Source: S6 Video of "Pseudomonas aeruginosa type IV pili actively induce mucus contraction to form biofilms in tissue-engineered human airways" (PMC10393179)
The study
The authors grow primary human bronchial epithelial cells as a tube inside a collagen/Matrigel gel (an "AirGel"), with air in the lumen, infect the lumen with P. aeruginosa, and film the bacteria on the mucus of the living tissue.

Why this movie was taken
Most infections used the laboratory strain PAO1, which can differ from strains infecting people. Here an AirGel was infected with AP1913, an isolate from the bronchoalveolar lavage fluid of a cystic fibrosis patient (the Methods call the clinical strain AP1889). Green is mucus, which the Methods label with fluorescein-jacalin, a lectin that binds glycans; orange is bacteria (mScarlet in most strains; not stated specifically for this one). Single panel, spinning disk confocal; the matching figure uses maximal intensity projections of z-stacks. The printed clock runs from 245 to 335 min, probably since inoculation; 19 frames, so about 5 min apart if evenly spaced. Scale bar 50 µm.

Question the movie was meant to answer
How do the mucus and the bacteria of a patient-derived strain behave over time, and does it resemble the laboratory strain?

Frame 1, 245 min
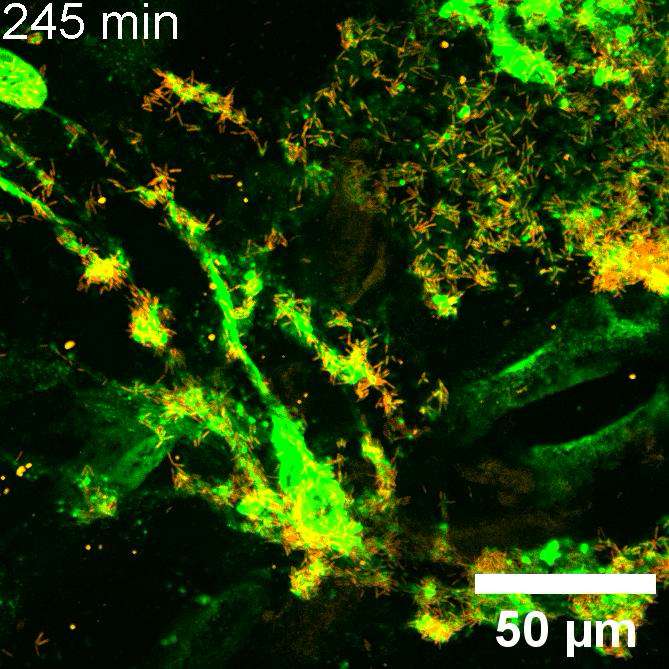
The system is the mucus-lined surface of a human bronchial epithelium, with air above it and a cystic fibrosis isolate of *P. aeruginosa* growing on it. In healthy airways, goblet cells secrete mucins, heavily O-glycosylated polymers that swell into a gel, trap inhaled microbes and are carried off by beating cilia. *P. aeruginosa* can bind mucus, divide in it and, in many strains, crawl with retractile type IV pili. The movie asks whether this isolate simply grows on the gel or also remodels it, as one might compare with PAO1.

At 245 min the bacteria have already colonised the mucus, and they are unevenly spread. Jacalin marks mucus as thin strands, clumps and one large mass with a long strand leading into it; rods stud these structures and are sparse on the bare epithelium between them, so mucus is probably their main attachment site. Two arrangements coexist: a loose carpet of individually resolvable rods among small mucus fragments, and dense clusters where bacteria and mucin overlap, including a packed one beside the carpet. The straight strands suggest mucus under tension, but one frame cannot show whether bacteria, cilia or secretion stretched it. Fainter jacalin signal probably outlines glycans on epithelial cells.

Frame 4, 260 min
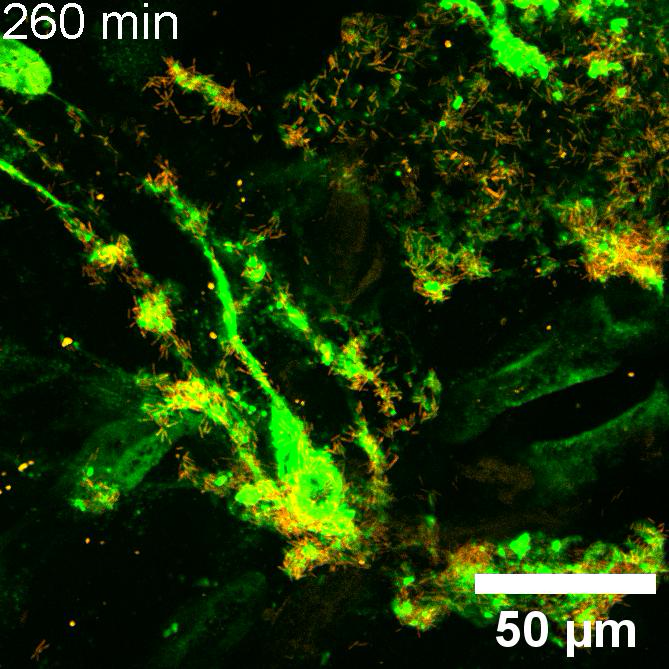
The mucus is being slowly rearranged, and its attached bacteria travel with it. Bright spots, probably stuck to the epithelium, and a dark, jacalin-rimmed cell barely shift, so this is not just stage drift. The clump beneath the large mass and the mucus bank beside it move roughly 5-8 µm in 15 minutes, the bank steadily toward the mass. The mass itself and the clusters on neighbouring strands shift less, so the gel is partly drawing together and partly sliding as a whole.

The carpet is becoming patchier: rods thin out near its lower edge while those around one mucin clump form a tighter, more isolated cluster. General dimming of the rods makes their numbers unreliable.

Bacteria that bind mucin and retract type IV pili could pull the gel inward this way. Beating cilia usually carry mucus far faster, but residual flow or drying of the gel remains possible. The long strand stays intact, consistent with a cohesive, load-bearing gel.

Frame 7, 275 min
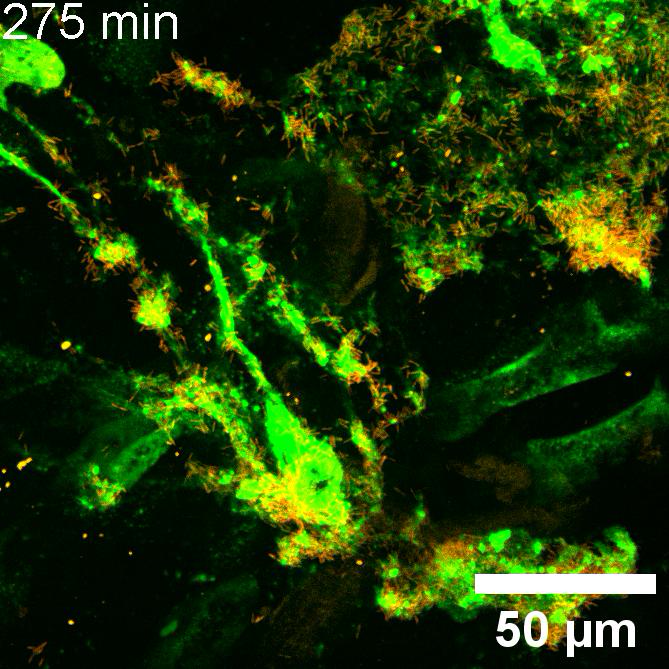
The mucus is contracting from several sides, not just drifting. The bank below slides another 5 µm or so toward the large mass, while the rounded mucin body at the far end of the field advances about 4 µm in nearly the opposite direction. A uniform current or stage shift cannot produce both, and epithelial landmarks shift only 1-2 µm, so the gel is moving over the tissue.

The bank also shortens: its far end draws in faster than the end nearest the mass, whose advance slows after 270 min. That may mean local compaction against resistance or anchorage. The packed cluster beside the carpet pulls inward into a compact wedge, bringing its bacteria and mucin together, and the clump at the carpet's lower edge moves back toward the carpet, so it is not detaching.

Type IV pilus retraction by mucin-bound rods would probably give such slow, distributed pulling. Drying or elastic recoil could too, and division may add to the cluster's density.

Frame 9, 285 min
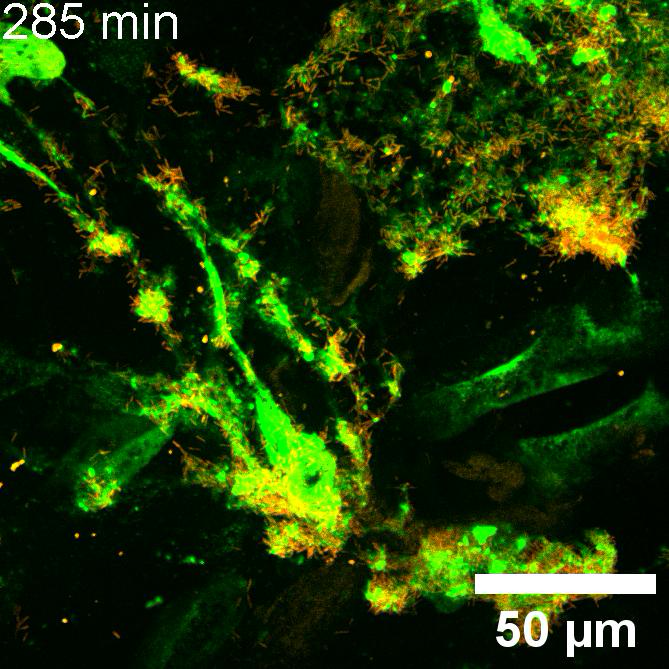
The mucus keeps contracting, and the carpet moves as one sheet, mostly after 280 min. Epithelial landmarks shift about 2 µm together, so mucus motion is judged against them. The packed cluster beside the carpet retracts about 6 µm, the clump at the carpet's lower edge about 5 µm and a mucin body deeper inside about 3 µm, in broadly the same direction. The cluster leaves a thin mucin thread trailing from its tip. The thread suggests that adhesive, stretchable gel is being pulled away from an attachment point; drying would not obviously draw one out, though it is not excluded. The bank still shortens, its far end moving about 3-4 µm toward the large mass. The mass itself moves about 2 µm toward the side of its intact strand, so it is also being drawn in.

In the carpet, rods and mucin fragments gather into patches separated by clearer gaps, which suggests local aggregation as well as bulk sliding. By contrast, rods around the small isolated cluster loosen and fan out. They probably crawl or are carried there, so bacteria are not uniformly locked into contracting gel. Pilus retraction remains a plausible but untested motor.

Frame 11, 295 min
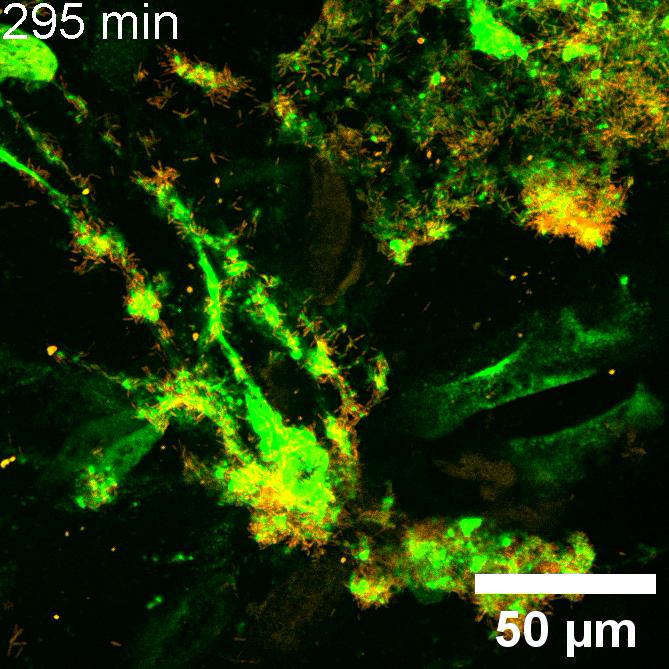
The contracting mucus breaks one of its attachments. The thread at the tip of the packed cluster has separated by 290 min: its far fragment stays with the epithelium while the cluster pulls away by roughly 6 µm beyond the field's 2-3 µm shift. That retraction is about equal in the two halves and slower than the step that drew the thread out just before 285 min, so the break itself brings no visible snap. Probably the thread carried little load by then, or the gel is too viscous to recoil sharply. The fragment left on the tissue still supports stretched mucin anchored there, and makes drying alone a poor explanation for this local event.

The bank slides about 3 µm toward the large mass, now with little further shortening, so translation dominates over compaction here. The mass creeps about 2 µm and its bacteria-rich underside draws up about 4 µm. At the carpet's lower edge, the mucin clump moves about 4 µm into the carpet.

Rods remain on these moving structures, placing them where pilus retraction could pull on mucin. Elsewhere, rods on the side strands become more spread out between clusters, so some redistribute locally.

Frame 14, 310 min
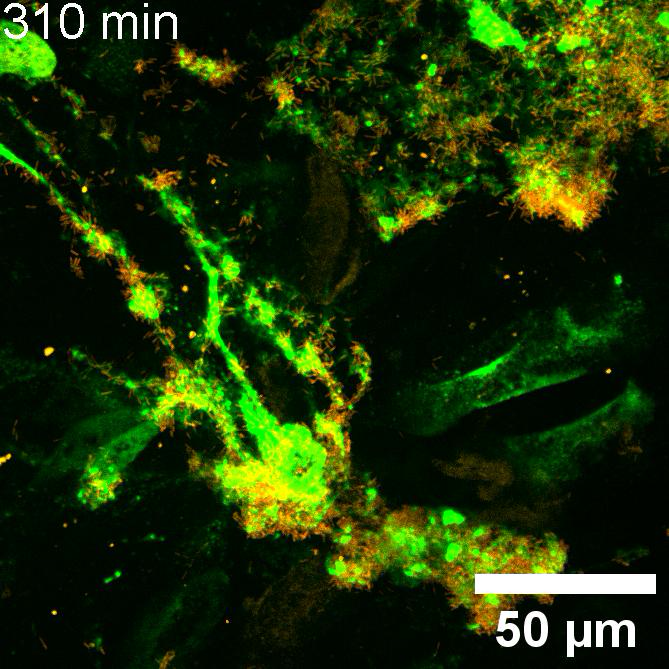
The bank and the large mass are now joining. The bank keeps sliding steadily over the tissue, about 5-7 µm toward the mass after subtracting the roughly 1 µm shift of epithelial landmarks. The mass's pore barely moves, but its bacteria-rich underside draws up 2-3 µm, and the gap between bank and mass fills with rods and mucin fragments. The bank's far end gains on its middle, so modest shortening has resumed along with the translation.

The carpet also contracts. Its packed cluster retracts another 4 µm or so beyond the tissue shift, even though its thread has already parted. That continued motion argues against a brief elastic recoil and favours ongoing pulling, although slow relaxation of a viscous gel remains possible. The clump at the lower edge advances steadily, about 1.7 µm every five minutes, then nearly 3 µm in the last five, while the packed cluster also quickens. The two speeding up together suggests that pull is building, or resistance falling, across the carpet.

Rods filling the closing gap are well placed to link both gels through type IV pili, which is a guess without a pilus mutant.

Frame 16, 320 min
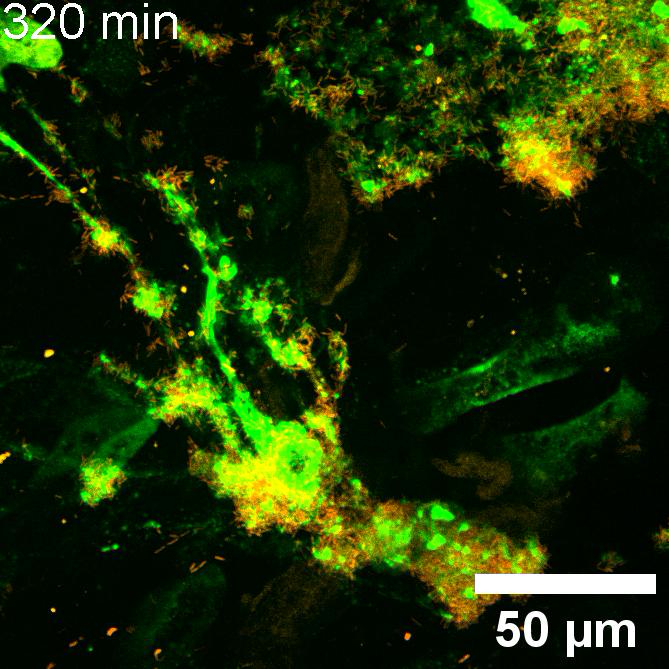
The mucus is separating into two domains, because the carpet now outruns the rest of the gel. Epithelial landmarks shift less than 1 µm, yet the clump at the carpet's lower edge travels 10-11 µm inward and the packed cluster's tip 7-8 µm, both faster in the second half. This continues the speeding-up seen by 310 min and fits sustained pulling, or attachments giving way one after another, better than a decaying recoil. A large mucin body deeper in the carpet moves only 4 µm or so the same way, so the carpet slides and compacts at once.

The bank moves about 5 µm on a partly shared heading, not an opposed one, but runs into the nearly stationary mass, closing their remaining gap. The carpet has no such stop, so more epithelium is exposed between the domains. The mass's side arm and loop also draw in, and a nearby isolated clump rounds up.

Rods remain dense on the moving gel, consistent with pilus-driven contraction but not proof. The small isolated cluster travels along with the carpet and leaves groups of rods on the epithelium; a few others appear on bare tissue, perhaps arriving or dispersing.

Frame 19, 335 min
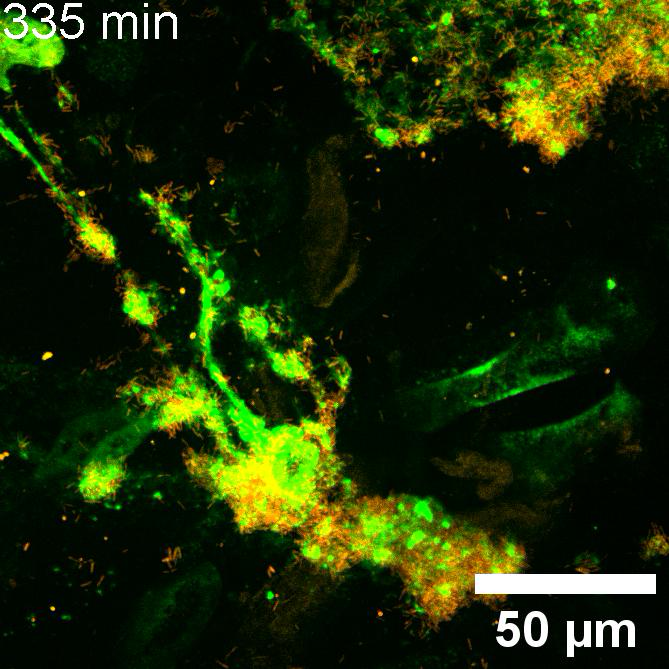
The carpet and the strand network pull apart. Until 325 min the carpet keeps sliding at about 6 µm in five minutes. By 330 min its edge has swung to a new heading and covered about 8 µm, while the mucin strand, its neighbouring clumps and the beads on the thinner strand all spring 2-3 µm away from the carpet, toward the mass. They move more slowly by 335 min, and epithelial spots beside them shift less than 1 µm. Simultaneous movement apart, fast and then slowing, suggests that a link between the domains let go and stored tension was released. No break is visible, so the link was faint or lay outside the field.

The carpet slows after 330 min, having moved its lower-edge clump about 14 µm and the cluster's tip about 10 µm. Small bright spots uncovered at the edge stay put, so the gel slides off the epithelium. The bank still shortens into the mass: its far end advances about 5 µm, its near end about 3. More single rods lie on exposed epithelium, left behind or dispersed.

Over 90 minutes, this isolate's mucus has gathered into dense, bacteria-rich aggregates. That resembles PAO1 in AirGels, where retracting type IV pili contract mucus; here the pilus mechanism remains inferred.

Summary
Mucins secreted onto the airway surface form a cohesive, adhesive gel that *P. aeruginosa* colonises densely. At 245 min, AP1913 rods lay in a loose carpet over mucus fragments and in clusters along strands. Over 90 minutes the gel contracted while the epithelium moved only a few micrometres, its landmarks drawing slightly together beneath the mucus. By 275 min the packed cluster beside the carpet had compacted. The carpet stepped inward just before 285 min, drawing out a mucin thread that parted by 290 min and left a fragment on the tissue. The bank slid toward the large mucin mass, met it around 310-320 min and kept shortening. The carpet drew away from the mass, speeding up from 310 to 330 min; its edge moved more than 40 µm in total, baring epithelium. Between 325 and 330 min the strands sprang back toward the mass as the carpet leapt away. By 335 min the loose network had become dense aggregates rich in rods and mucin, with scattered rods left outside.

Rods that bind mucin and retract type IV pili probably pull the gel together. Division, flow, drying and elastic recoil could contribute, but drying alone poorly explains the thread or the carpet's late acceleration and sudden change of heading.

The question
Partly answered. The behaviour itself is clear: this patient isolate associates with mucus, and the two contract together into compact aggregates. The frames at 245, 275 and 335 min show the overall change; 290 min shows detachment and 310 min the joining of bank and mass. Bank and carpet share part of their heading, so some common sliding is likely. Simple drift still fails, because parts of the gel move at very different speeds, the bank and the rounded mucin body converge, and the strands later reverse.

Resemblance to the laboratory strain is qualitative. In the paper's companion movies, uninfected mucus barely deforms over 28 min, and a mucus patch with wild-type bacteria, presumably PAO1, loses roughly 15% of its projected area in an hour. Mucus carrying the pilus-less Δ*pilA* strain flows about 15-20 µm over the tissue in 30 min without visibly gathering. Sliding therefore needs no pili, whereas compaction is the feature shared with the wild type. Fields and time points differ, and no pilus mutant of this isolate is shown, so this movie cannot establish that pili power its contraction.

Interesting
1. A mucin fragment stays on the epithelium after its thread parts (290-335 min), and the strands recoil at 325-330 min as if a second link failed. Discrete adhesions may resist contraction and set its timing. In piglet trachea, MUC5AC from goblet cells is thought to anchor mucus bundles at several sites (PMC5596833). The first separation is clear; the second is inferred, and the anchors' identity is unknown. Laser-cutting threads and labelling MUC5AC, MUC5B and membrane mucins would test this.

2. A small mucus clump, apparently separate from the main network, rounds up by 335 min, while the larger domains separate and compact. Contraction may therefore be generated locally wherever rods and mucin mix, with anchored masses setting direction. I am moderately confident; hidden connections above or below are possible. Tracking strain against local rod density, with a *pilT* or *pilA* mutant, would test it.

3. Single rods and small groups lie on bared epithelium, more of them from 320 min. Some were left behind as an isolated cluster slid away with the carpet; others may be dispersing or newly arrived, and might gain access to epithelial cells. Faster imaging of sparsely photoconverted bacteria would trace them, and adhesion and invasion assays would test the consequence.

